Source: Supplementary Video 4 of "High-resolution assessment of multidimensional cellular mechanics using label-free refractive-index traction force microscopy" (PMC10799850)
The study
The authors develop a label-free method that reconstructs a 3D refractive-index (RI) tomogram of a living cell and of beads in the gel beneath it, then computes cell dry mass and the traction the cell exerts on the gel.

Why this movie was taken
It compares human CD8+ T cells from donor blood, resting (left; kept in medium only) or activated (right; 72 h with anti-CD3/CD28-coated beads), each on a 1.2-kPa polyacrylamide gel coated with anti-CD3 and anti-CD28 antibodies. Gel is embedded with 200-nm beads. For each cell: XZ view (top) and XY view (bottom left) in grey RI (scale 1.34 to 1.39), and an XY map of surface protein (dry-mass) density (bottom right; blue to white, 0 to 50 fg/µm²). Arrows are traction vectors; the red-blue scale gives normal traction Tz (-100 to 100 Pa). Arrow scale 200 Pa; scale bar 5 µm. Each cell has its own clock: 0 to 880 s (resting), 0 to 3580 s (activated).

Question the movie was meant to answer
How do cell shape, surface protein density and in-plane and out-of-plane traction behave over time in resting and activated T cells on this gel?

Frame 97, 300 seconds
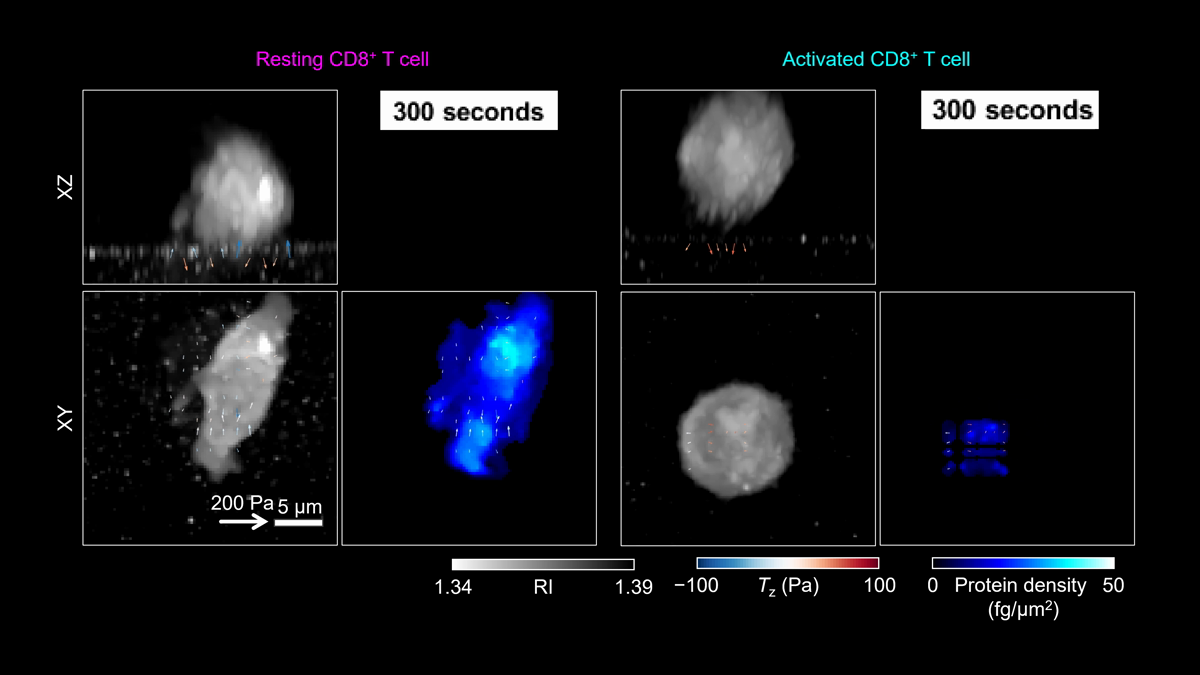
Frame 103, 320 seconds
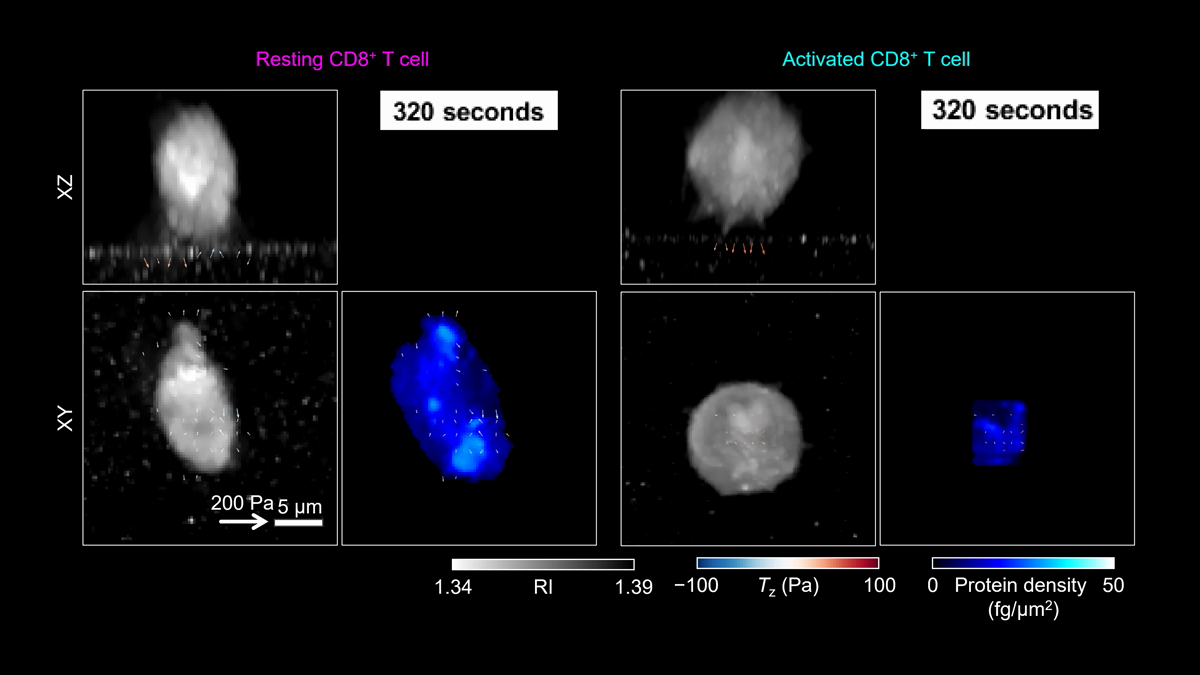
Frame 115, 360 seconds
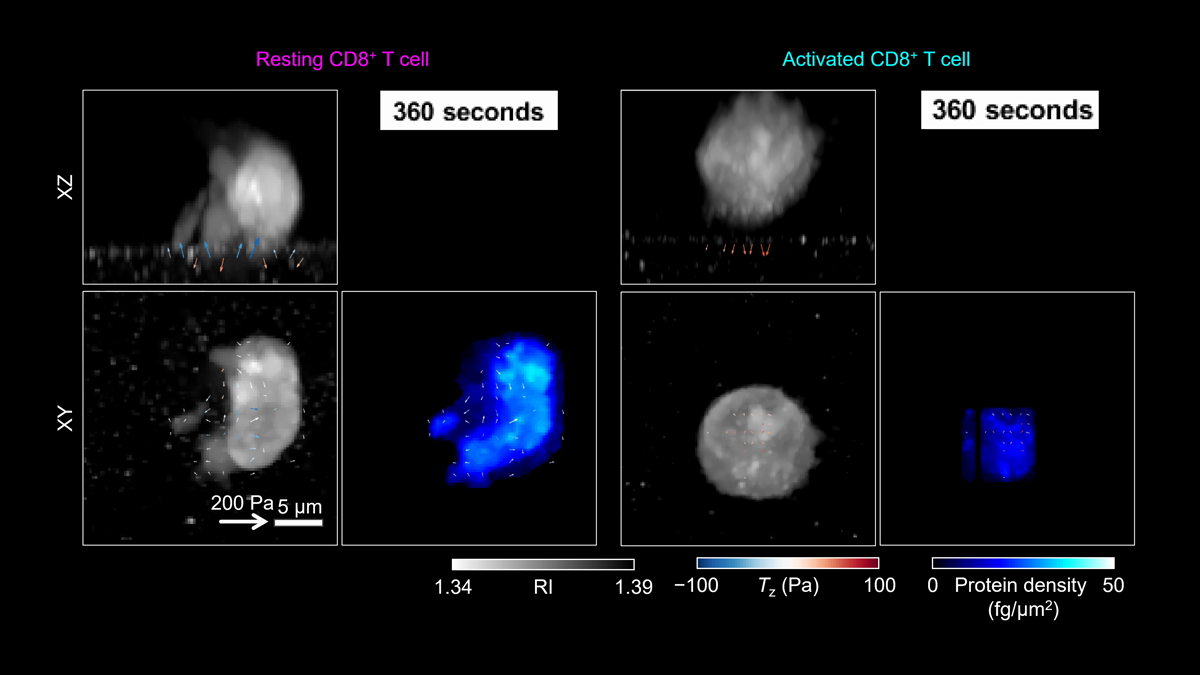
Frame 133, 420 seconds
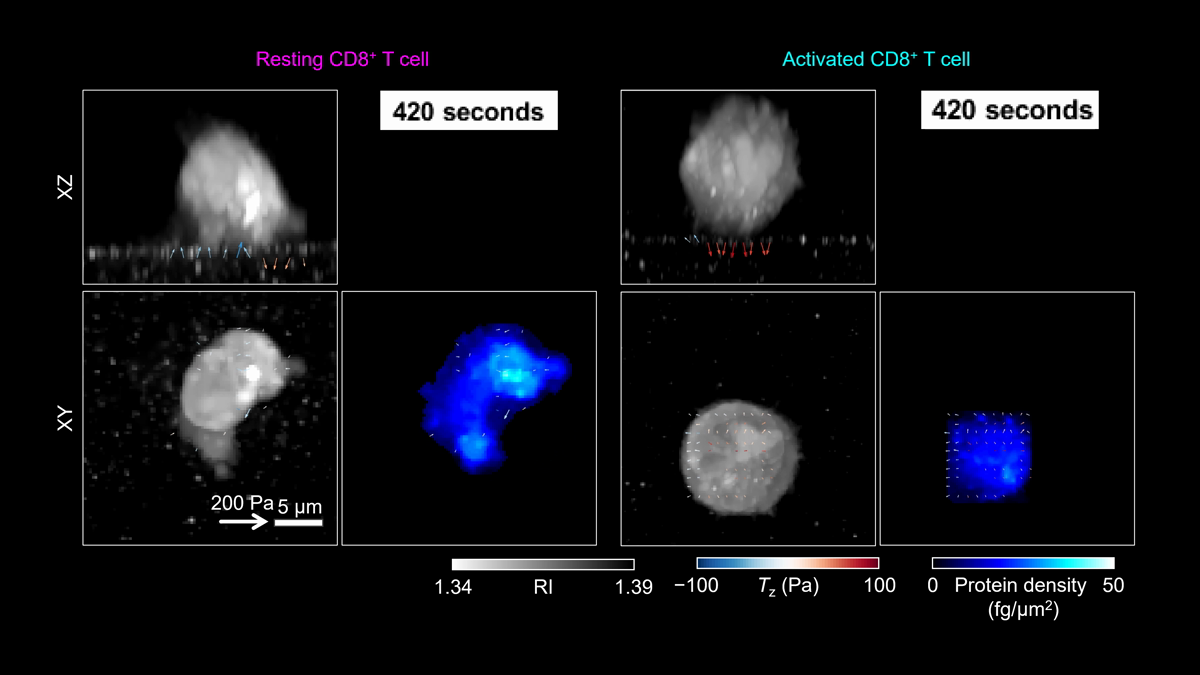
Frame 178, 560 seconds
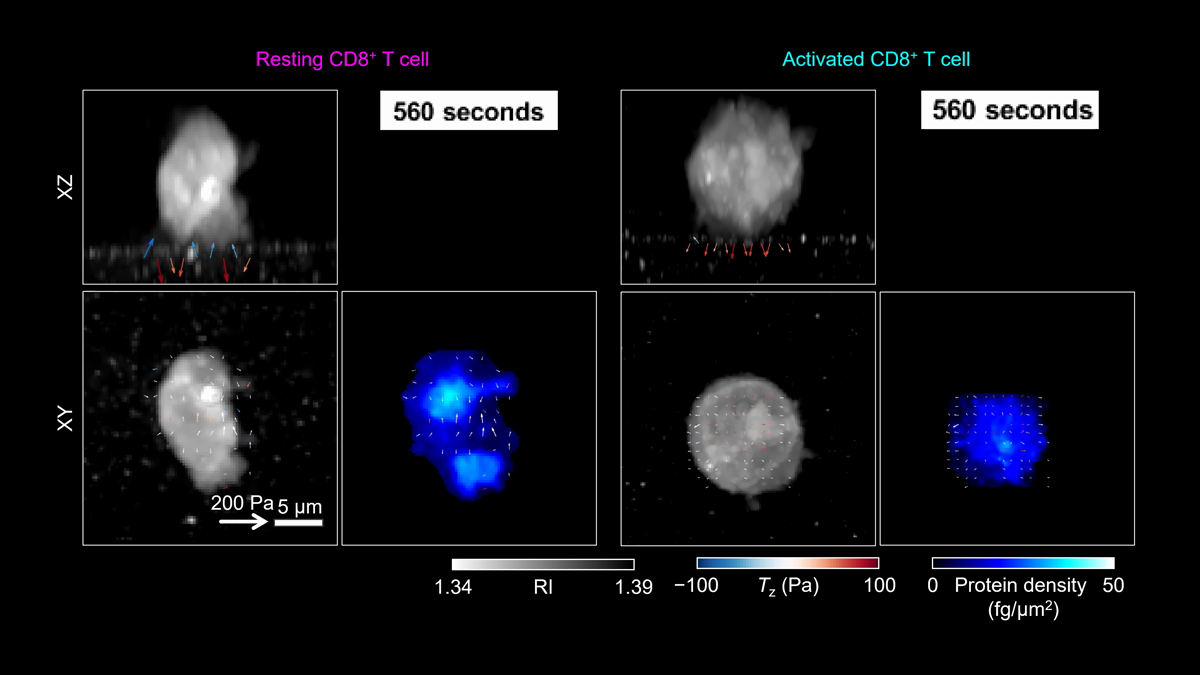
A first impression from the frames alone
Resting T cell relocates by planting a lobe and then swinging its whole body around a retained contact. Seen: one dense basal region stays in place while the opposite end re-forms about 9 µm away (300-320 s). The body then shifts about 7 µm onto a lobe planted first (340-360 s). Planting and swinging recur at 600-700 s and 740-760 s, the last while a small lobe with its own protein patch stays put. Several jumps complete within one 20 s interval. Inference: this is a bipedal, stepping search on antibody rather than smooth gliding or stable synapse spreading. It would let a cell sample a stimulatory surface without letting go. Upward pull under body and trailing processes suggests contractile hauling, but myosin was not imaged.

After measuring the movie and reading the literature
Resting T cell sways around fixed footholds
In one filmed resting human T cell (1 of 1), the body swung back and forth by up to 6 µm per 20 seconds for about 15 minutes, yet dense protein stayed over one small patch of the antibody-coated gel in 42 of 45 images, so the cell swayed in place instead of walking off.

What is missing comes first. There is one resting cell, sampled every 20 s, with no adhesion, actin or myosin marker. Whether the basal protein patches are true contacts, and what drives the motion, is untested.

A T cell on a stimulatory surface may spread into a still synapse or crawl as a kinapse. The first reader saw this resting CD8 cell plant a lobe and swing its body over, stepping across the gel.

The swings are real. With beads registered to 0.1 px, the centroid jumps 5.3, 6.1 and 5.1 µm in the three named intervals; 11 of 44 steps exceed 3 µm. Activated cells under similar segmentation move 0.8 and 0.3 µm per 20 s. In XZ the resting cell sometimes arches on separate legs.

Contact is partly retained. In the three named jumps one basal focus moves about half a micrometre. Across all 11 large jumps it is within 1 µm in 5, against 1.4 expected. Silhouette overlap shows nothing above its null.

The relocation fails. Path is 99 µm and net displacement 4 µm. A 27 µm² basal area is never uncovered. Shapes flipped or turned at random about the same centroids leave 4-12 µm² on average and never reach 27, even when body orientation is kept. Dense protein sits on the primary patch in 42 of 45 samples and on a second, 5.6 µm away, in 27 of 45. The lobe 'planted first' at 340 s is on that old primary patch.

The best reading is a tethered kinapse: swaying around a lasting foothold, with a second used on and off. The second is weaker (p=0.025). About 41% and 32% of the signal at the patches is a constant floor; subtracting it keeps the recurrence but moves the leading site by about 2 µm and brings up a third. A static gel feature, debris the cell grips, or a thin permanent foot could each supply that floor. The force arrows cannot decide, since displacement is measured in 11.7 µm blocks.

The paper prints many of these frames in Fig. 5a, omits the 360 s landing, and says only that traction lacked uniform polarity. Resting human naive CD8 cells are already known to favour kinapses and stay for hours on anti-CD3 spots without a synapse (PMC5775504). What is left is a candidate for how one such cell holds on. Interference-reflection imaging at 1-2 s on many resting cells, with and without antibody, would settle it.

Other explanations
(1) Ordinary amoeboid shape change of a confined cell, common core by geometry. For: nulls do give some core (9-12 µm² when orientation is kept). Against: 27 µm², 0 of 150 in each. About 0.15.

(2) Static debris or gel irregularity adding constant signal. For: floor 41% and 32%; residual protein and faint RI at the second patch when the body leaves. Against: RI there falls from about 180 to 18; recurrence survives floor subtraction, with shifted positions. As whole explanation 0.12; as a contributor, or the thing gripped, not excluded.

(3) True bipedal relocation: net 4 µm on a 99 µm path. About 0.05.

(4) Full detachment and drift between samples. For: closest focus moves over 1 µm in 6 of 11 large steps. Against: the cell covers the same patch in every sample. About 0.08.

(5) Stage drift: excluded by bead registration.

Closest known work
PMC5775504 (opened by search terms): resting human T cells on anti-CD3 + ICAM1; naive CD8 cells favour motile kinapses and stay over 3 h on cell-sized stimulatory spots without a synapse. Same: motile yet durably held resting CD8 cells. Differs: glass, ICAM1, printed spots, position tracking. Left as new: a candidate micrometre-scale foothold on a nominally uniform soft gel in one cell. PMC8666840, PMC4136924, PMC10427406: abstracts only, not opened (Dictyostelium traction modes; myosin IIa/LFA-1 in T cells; macrophages bridging non-adhesive gaps). PMC10799850 is the source.

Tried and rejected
Silhouette overlap as evidence of anchoring: no different from null in big steps (0.551 vs 0.558). Silhouette common core count: p=0.165. Presence at protein>40 saturates (p=0.97), so dense thresholds and foci were used. 'A focus is retained in every jump': rejected, 5 of 11 within 1 µm. 'Exactly two footholds': not firm (p=0.025 for the second; third site after floor subtraction). Static floor: measured, 41% and 32%, not fully excluded. Upward pull as contractile hauling: untestable, displacement subsets are 11.73 µm.

